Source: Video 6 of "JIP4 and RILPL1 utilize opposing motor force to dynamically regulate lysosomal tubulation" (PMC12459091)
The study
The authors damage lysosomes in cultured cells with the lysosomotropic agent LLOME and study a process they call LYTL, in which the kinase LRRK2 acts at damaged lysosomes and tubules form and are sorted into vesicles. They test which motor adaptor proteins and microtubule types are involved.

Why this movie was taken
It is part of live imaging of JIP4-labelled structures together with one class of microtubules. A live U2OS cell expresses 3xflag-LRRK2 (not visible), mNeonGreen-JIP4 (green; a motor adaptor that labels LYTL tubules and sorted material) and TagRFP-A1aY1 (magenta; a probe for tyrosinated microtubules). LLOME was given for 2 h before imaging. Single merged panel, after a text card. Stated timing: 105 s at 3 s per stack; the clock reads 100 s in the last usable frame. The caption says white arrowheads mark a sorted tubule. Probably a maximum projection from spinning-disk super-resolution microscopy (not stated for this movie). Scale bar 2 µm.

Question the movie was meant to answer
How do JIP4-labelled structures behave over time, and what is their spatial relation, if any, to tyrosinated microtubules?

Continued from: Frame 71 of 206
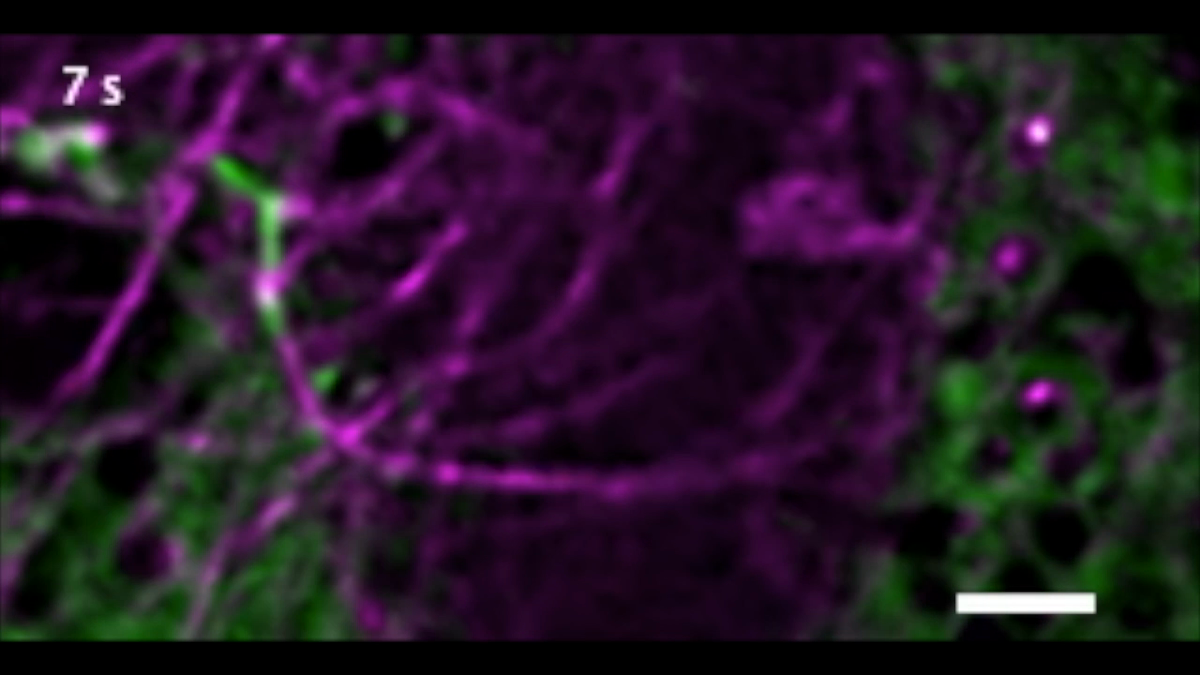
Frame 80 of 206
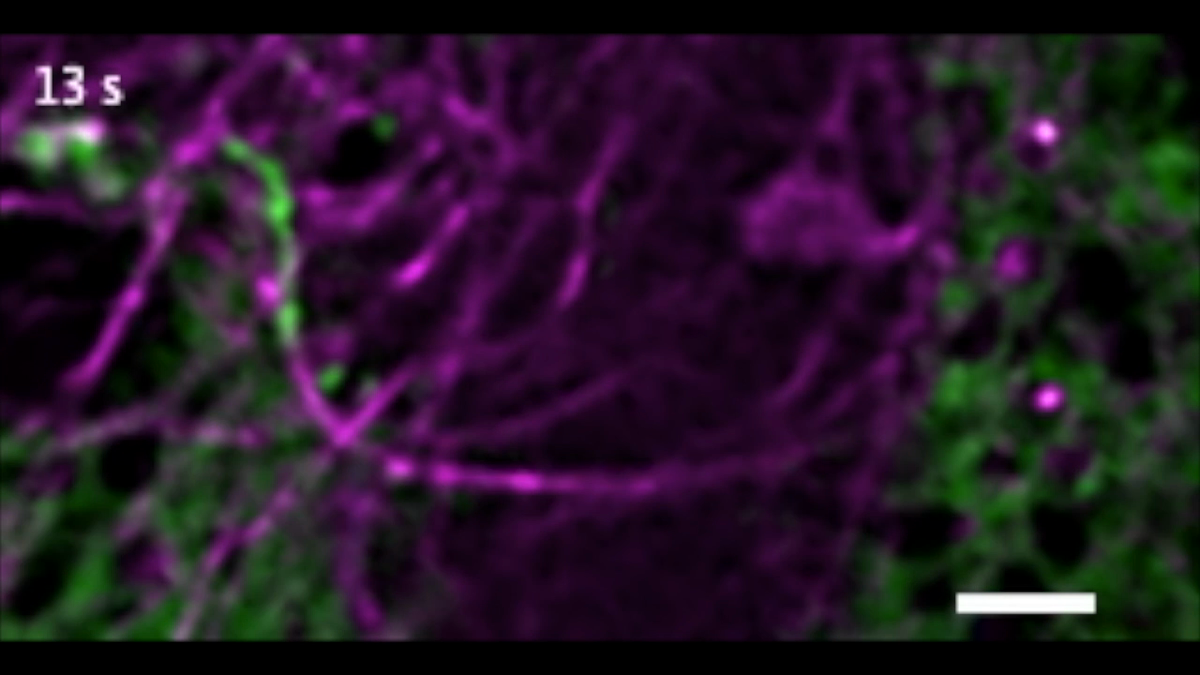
The JIP4 tubule holds its bent shape until 10 s, then relaxes within one 3 s step: by 13 s the sharp corner has opened into a smooth arc and the lower arm has swung about 0.3 µm toward the nuclear side. The tyrosinated filament that ended on the corner weakens there by 10 s and no longer reaches the tubule at 13 s, so the shape change coincides with loss of a lateral hold at the corner. Detachment of JIP4-linked motors, or withdrawal of the filament itself, would both fit. The membrane remains curved because other points still constrain it.

The bright tyrosinated spot that overlapped the lower arm stays behind as the tubule moves off it, and the side filament leading to it is no longer clear. The idea that this filament offers a track is therefore weakened. By contrast, the curved filament at the lower end shifts sideways with the tubule and stays aligned, which supports real attachment there.

The lower end also advances slightly along that filament, perhaps 0.2 µm, while the tip remains near the thick microtubule. The tubule is reshaping and perhaps lengthening, not yet clearly travelling.

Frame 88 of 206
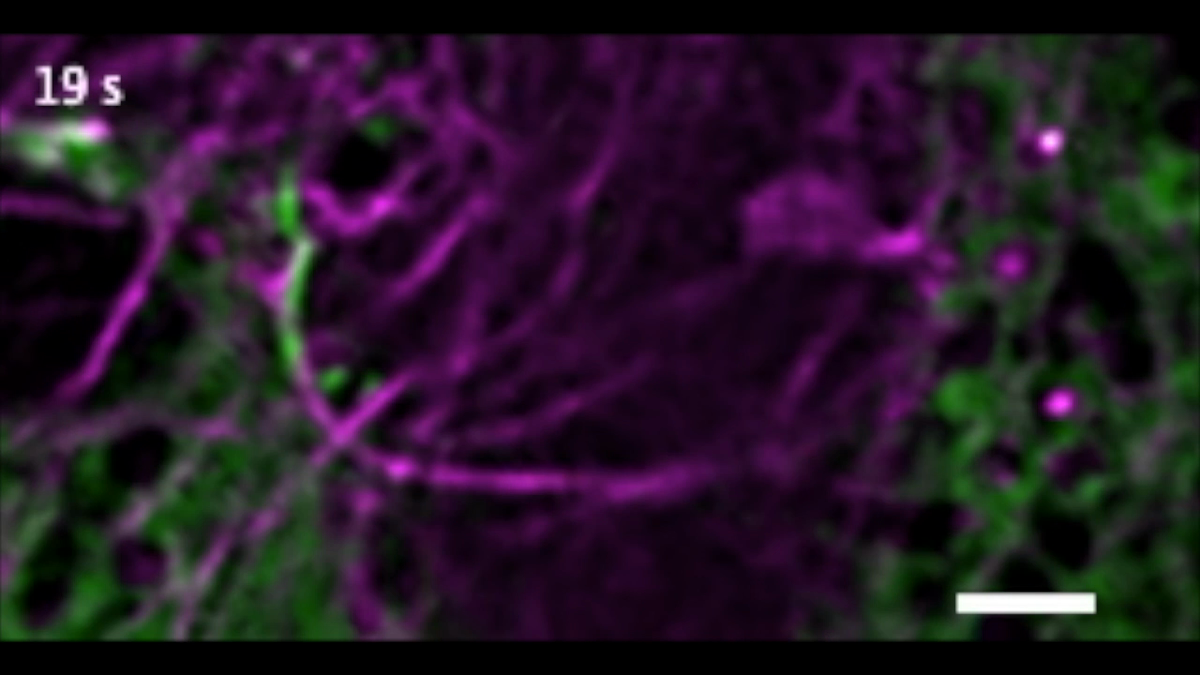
The JIP4 tubule now begins to move as a whole, and the lower end is leading. Its upper tip thins and draws back slightly by 16 s, then by 19 s it has left the thick tyrosinated microtubule and swung about 0.9 µm toward the nuclear side. Over the same last step the lower end advances roughly 0.5 µm along its curved filament, after almost no advance in the step before. JIP4-positive length stays near 3.5 µm, so this looks more like release of a rear attachment followed by sliding than further stretching, as expected if JIP4-linked motors pull the lower part. The thick microtubule also dims near the tip, so some of the tip may have left focus.

The tubule's lower half now adopts the filament's smooth curve, with strong overlap between the two labels, while its upper segment remains slightly offset and little labelled by tubulin. That supports guidance by a tyrosinated track, although the filament's own bending could contribute. My view of the upper end as the advancing one no longer holds: it is now trailing.

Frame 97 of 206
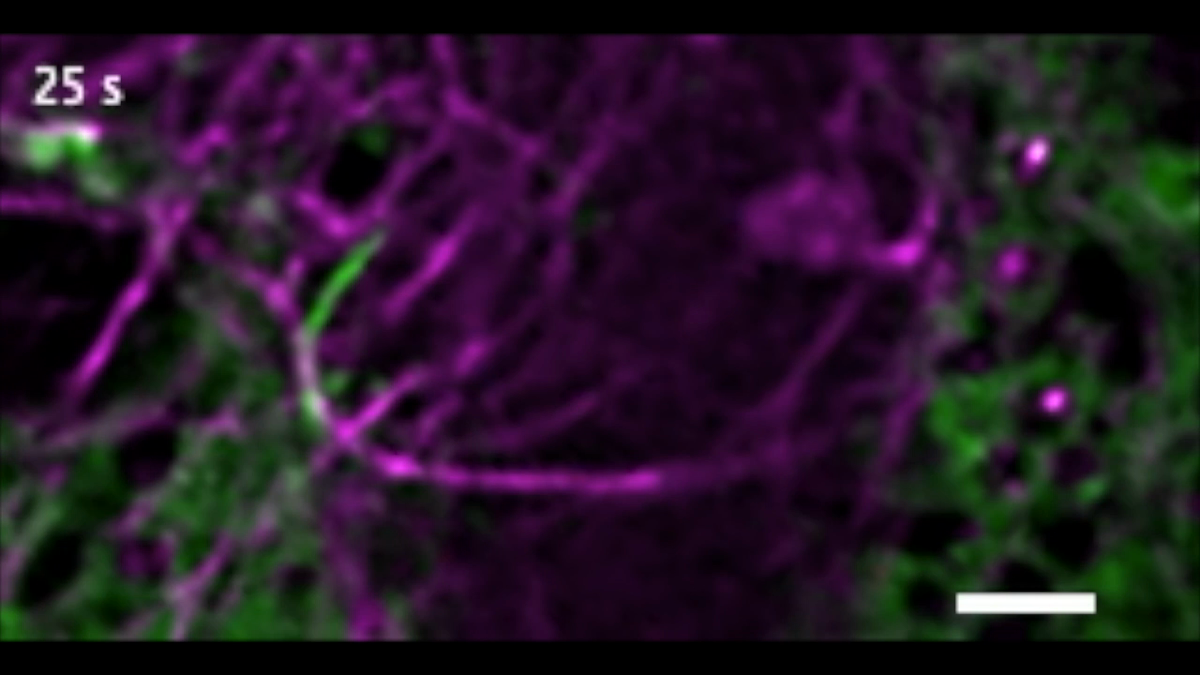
The JIP4 tubule is being drawn slowly along its tyrosinated track by the leading lower end while the trailing half swings free. The lower end advances about 0.3 µm in each step and by 25 s is roughly 0.2–0.3 µm short of the crossing. That averages about 0.1 µm per second, well below a typical full-speed motor run, which suggests pauses, drag or a lingering tether.

The rear folds into a hook at 22 s, with its corner against a neighbouring labelled filament, then straightens by 25 s as its tip sweeps about 1.6 µm toward the nuclear side. Length stays near 3 µm, so the membrane is unfolding and sliding rather than stretching, which supports a sorted carrier. A transient hold at that corner is plausible, but the overlap could be projection alone.

By 25 s the leading half overlaps the curved microtubule closely, whereas the trailing half leaves it with little labelled tubulin beneath. Motors are therefore probably engaged mainly toward the front, though their type remains unknown.

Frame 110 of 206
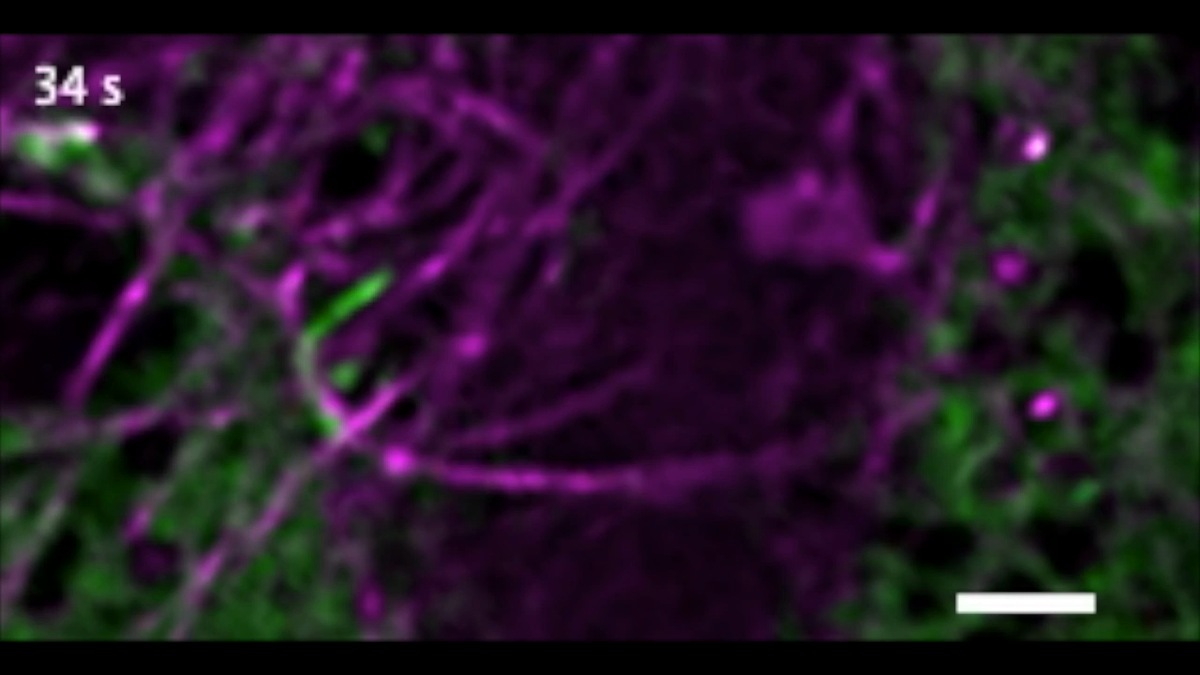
The JIP4 carrier stalls just short of the filament crossing and then moves up to it. From 25 to 31 s the leading end does not advance, stopping about 0.3 µm before the crossing, and it covers that distance in the last step, reaching the crossing by 34 s. The trailing arm beyond the bend shortens from about 1.8 to 1.5 µm, most of it in that same step, while total length falls only slightly, to about 3 µm. With the bend almost stationary, this exchange between the two arms argues for pulling from the front rather than growth, and strengthens the case for a sorted tubule.

At the bend, the tyrosinated filament continues toward a junction behind, while the trailing arm leaves it and swings toward the nuclear side, so the bend is probably the rearmost engaged point. The free tip approaches a neighbouring labelled filament by 31 s but shows no clear capture.

The pause probably reflects resistance at the bend, hindrance from the crossing filaments just ahead, or few engaged motors. No choice of onward track is visible yet. A small JIP4 punctum beside the front arm stays put, so it is probably separate membrane.

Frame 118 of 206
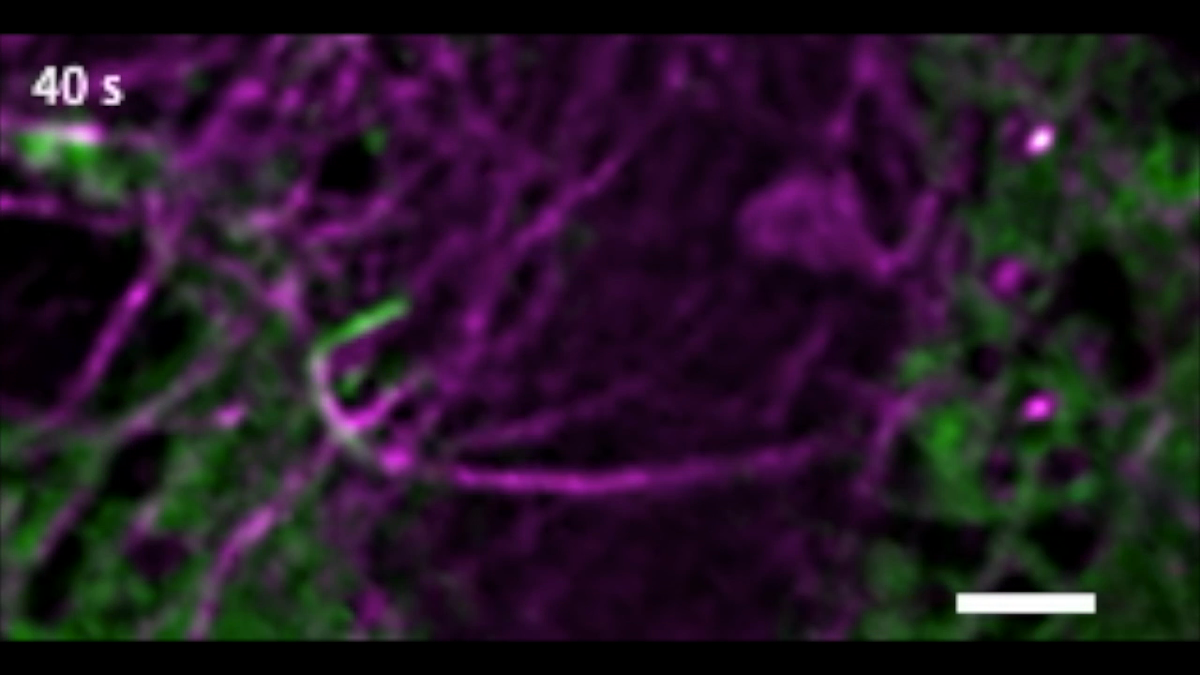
The JIP4 carrier is now passing the filament crossing and stays on the curved tyrosinated track rather than turning onto the crossing microtubule. By 37 s its pale leading part, where both labels overlap, has entered the crossing, and by 40 s it lies about 0.5 µm beyond its 34 s position, pointing toward the bright tubulin node where the long filament over the probable nucleus begins. The JIP4 signal is faint there, so the exact end is uncertain.

The rear bend relaxes into an arc at 37 s, then sharpens again at 40 s about 0.3 µm nearer the nuclear side. The filament under it moves the same way, by about 0.2 µm, so the bend partly carries its track with it, as expected if the membrane pulls on the microtubule; release and re-attachment further along may account for the rest. The trailing arm keeps its length of about 1.5 µm and is carried along, with little clear tubulin beneath it. Advance near 0.1 µm per second shows that the crossing did not block the carrier, although its filaments may have caused the earlier pause just in front.

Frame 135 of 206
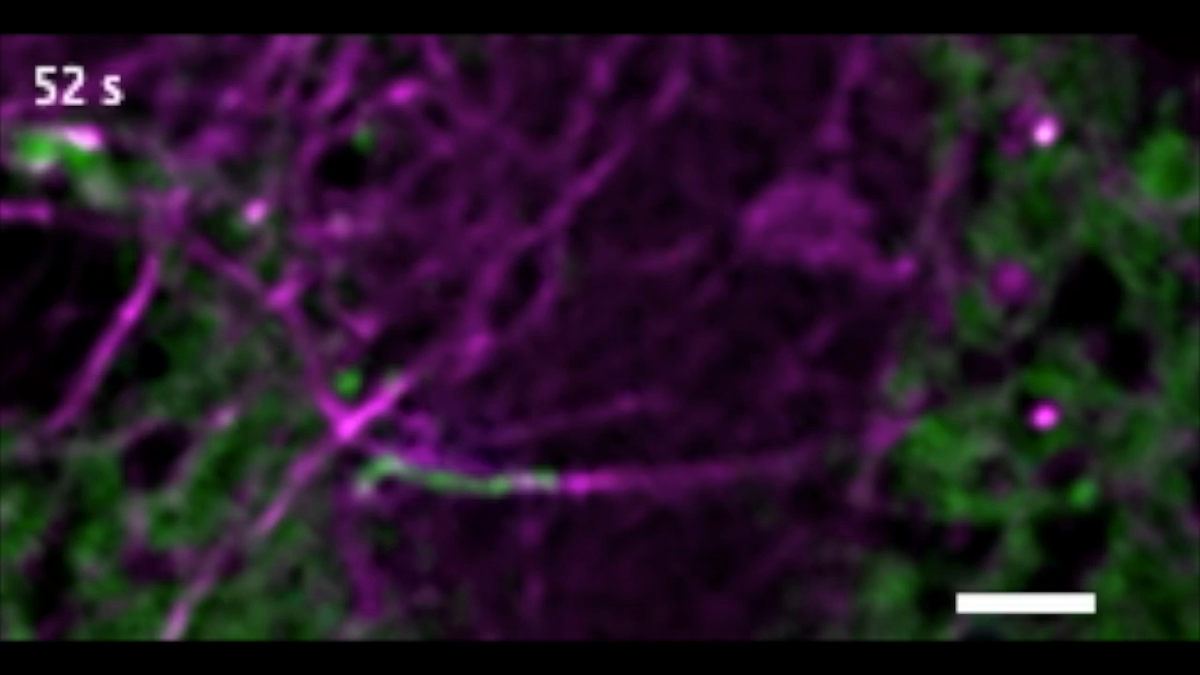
The JIP4 carrier breaks into a fast run once its rear clears the bend, leaving the crossing behind and moving onto the long tyrosinated microtubule over the probable nucleus. Through 46 s the front creeps past the tubulin node at under 0.2 µm per second while the trailing arm shortens around the bend from about 1.5 to 1 µm. By 49 s that arm is gone, and by 52 s the front has gained another 1.3 µm or so, about 0.4 µm per second. Length stays near 3 µm, and the entire tubule has left its starting place, strong evidence for a sorted carrier.

The acceleration suggests that drag or a rear attachment at the bend had limited the motors. The tyrosinated filament at the bend supports this: it stays bowed about 0.2 µm toward the nuclear side through 46 s, then moves back and straightens as the tubule leaves, so the two were probably mechanically coupled.

The front half overlaps the long filament ahead of it, supporting track following; the rear, with a small hook, lies slightly off tubulin, though fast motion between channel exposures could add an offset. The nearby JIP4 punctum stays behind, confirming separate membrane. Motor identity remains unresolved.

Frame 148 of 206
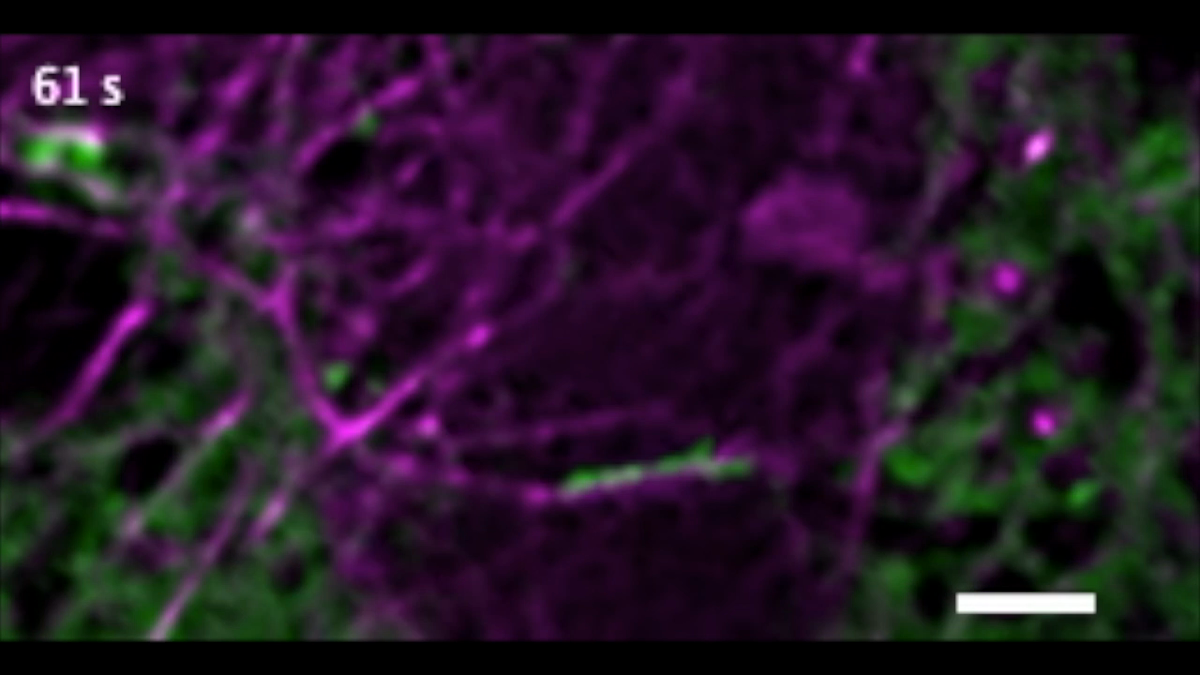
The JIP4 carrier completes its fastest run and then nearly stalls on the same tyrosinated track. Between 52 and 55 s the whole tubule shifts a little over 2 µm, about 0.7 µm per second, within the usual range for both kinesin-1 and dynein. Its rear hook pulls out, and the tubule lies straight along the line of the long filament, which was labelled there before it arrived and is still visible ahead. Following that line over such a distance makes chance overlap unlikely.

Behind the carrier the same filament is now much fainter than before it passed. It may have bent out of focus as the tubule pulled on it, or one microtubule of a bundle may have shortened or shifted; the movie does not separate these.

From 55 to 61 s the front gains only about 0.5 µm. The rear gains more, about 0.9 µm, so the tubule shortens a little and a kink appears midway by 58 s, lying nearer the front at 61 s. This suggests slack membrane: the leading motors have probably paused or met resistance while the rear keeps closing up.

The labelled filament fades roughly 0.5 µm ahead of the front, so the carrier may be nearing the end of its track, though the filament could instead leave focus or continue detyrosinated.

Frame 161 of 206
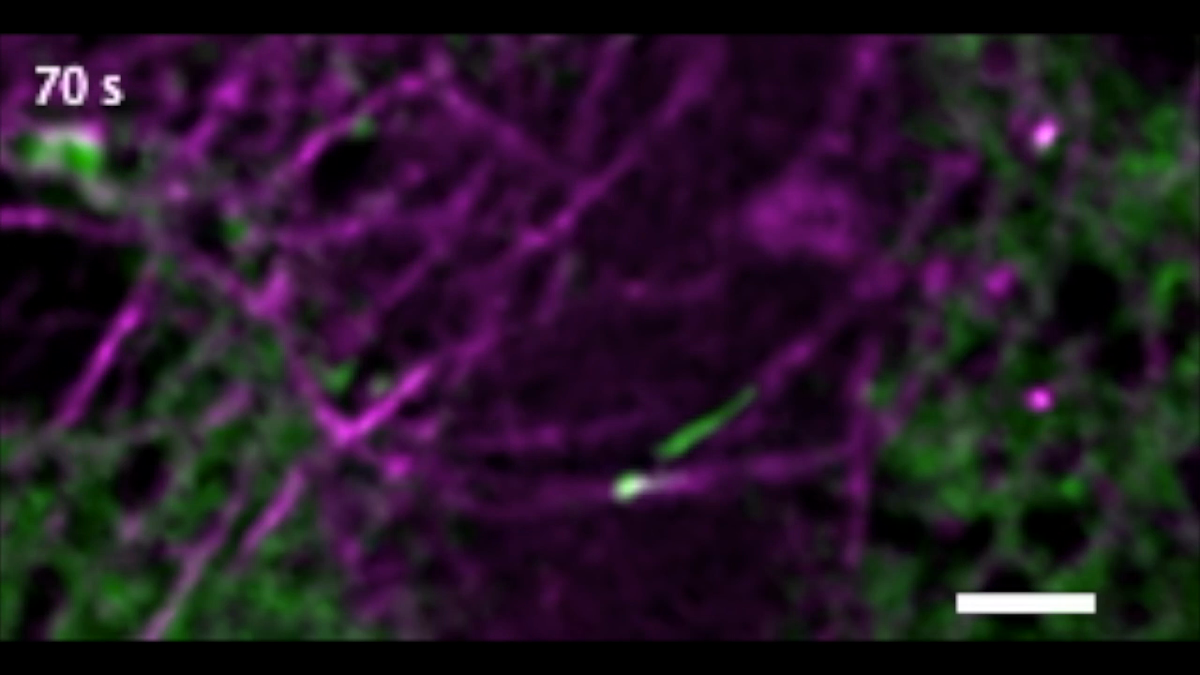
The JIP4 carrier appears to divide while its front changes track. The kink near the front at 61 s was probably the start: by 64 s an arm has risen from it by nearly 1 µm, and a gap of about 0.5 µm separates this V-shaped front from the rear piece. By 67 s the front is a straight rod about 1.6 µm long, aimed at an oblique tyrosinated filament that becomes clearer ahead of its tip, while the rear, still on the original track, shortens into a bright body.

Motors pulling on two filaments could stretch and break the membrane; the shortening fits a relaxing severed end. The gap persists at 70 s, which favours fission, but a thin neck lacking JIP4 could remain. Tubulin overlaps the rear body strongly, but the front rod only weakly, so the switch rests mainly on alignment. Neither piece is clearly travelling by 70 s.

The original filament now extends well past the carrier's former front, so I was probably wrong that the track was ending.

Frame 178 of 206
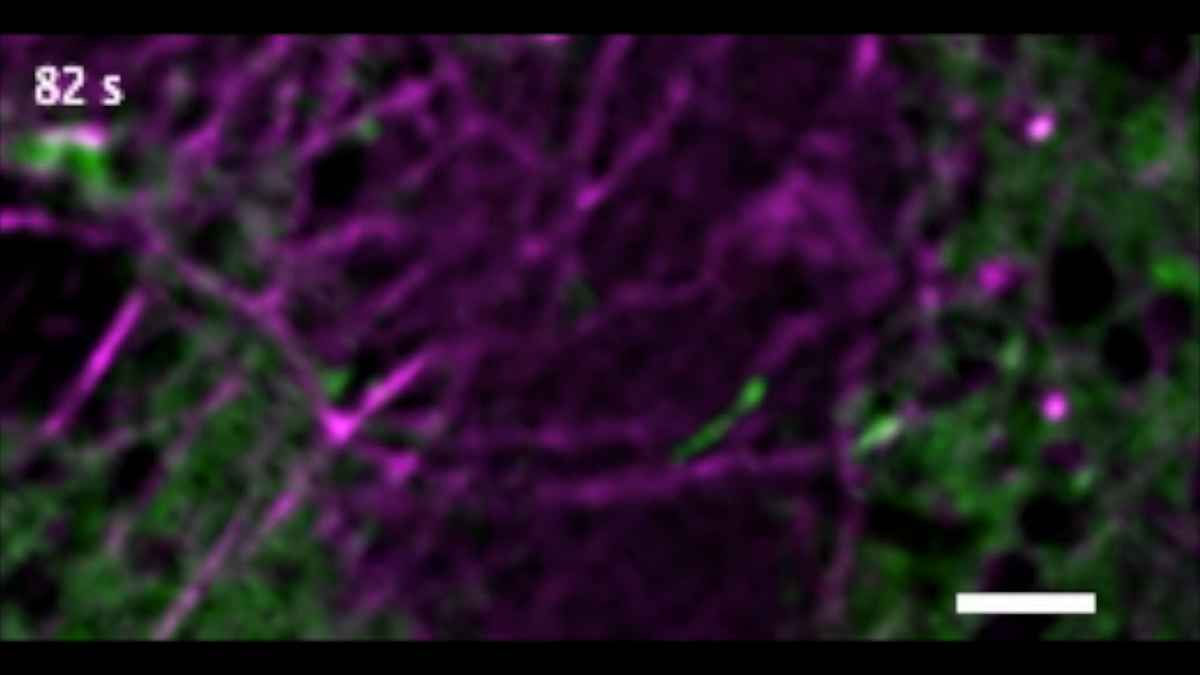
The JIP4 carrier has now clearly become two, and the pieces behave differently on separate tyrosinated tracks. The compact rear piece keeps to the original filament, moving about 1 µm by 73 s and then only about 0.3–0.5 µm per step. By 82 s its place is empty and a JIP4 body of similar length and brightness, strongly overlapping tubulin, lies about 2 µm further along, where that filament meets the cytoplasm beyond the nuclear region. If it is the same piece, it ran at 0.6–0.7 µm per second.

The front rod shuttles along the oblique filament: its tip goes out about 1.2 µm by 73 s, back by 76 s, partly out at 79 s, then back near its start. As it draws back at 76 s, JIP4 collects in a bulb at the far end with a thinner stem behind, and this bulb persists to 82 s with little change in the total signal. The membrane has therefore probably bunched up against a point still held on the track, as expected when tension drops. Opposing motors could drive the shuttling, as could recoil on an unseen tether. Its alignment, and clear overlap with tubulin at 73 s, strengthen the track switch.

The pieces nearly meet at 76 s, so a thin link may have survived the earlier gap; their later wide separation supports completed fission.

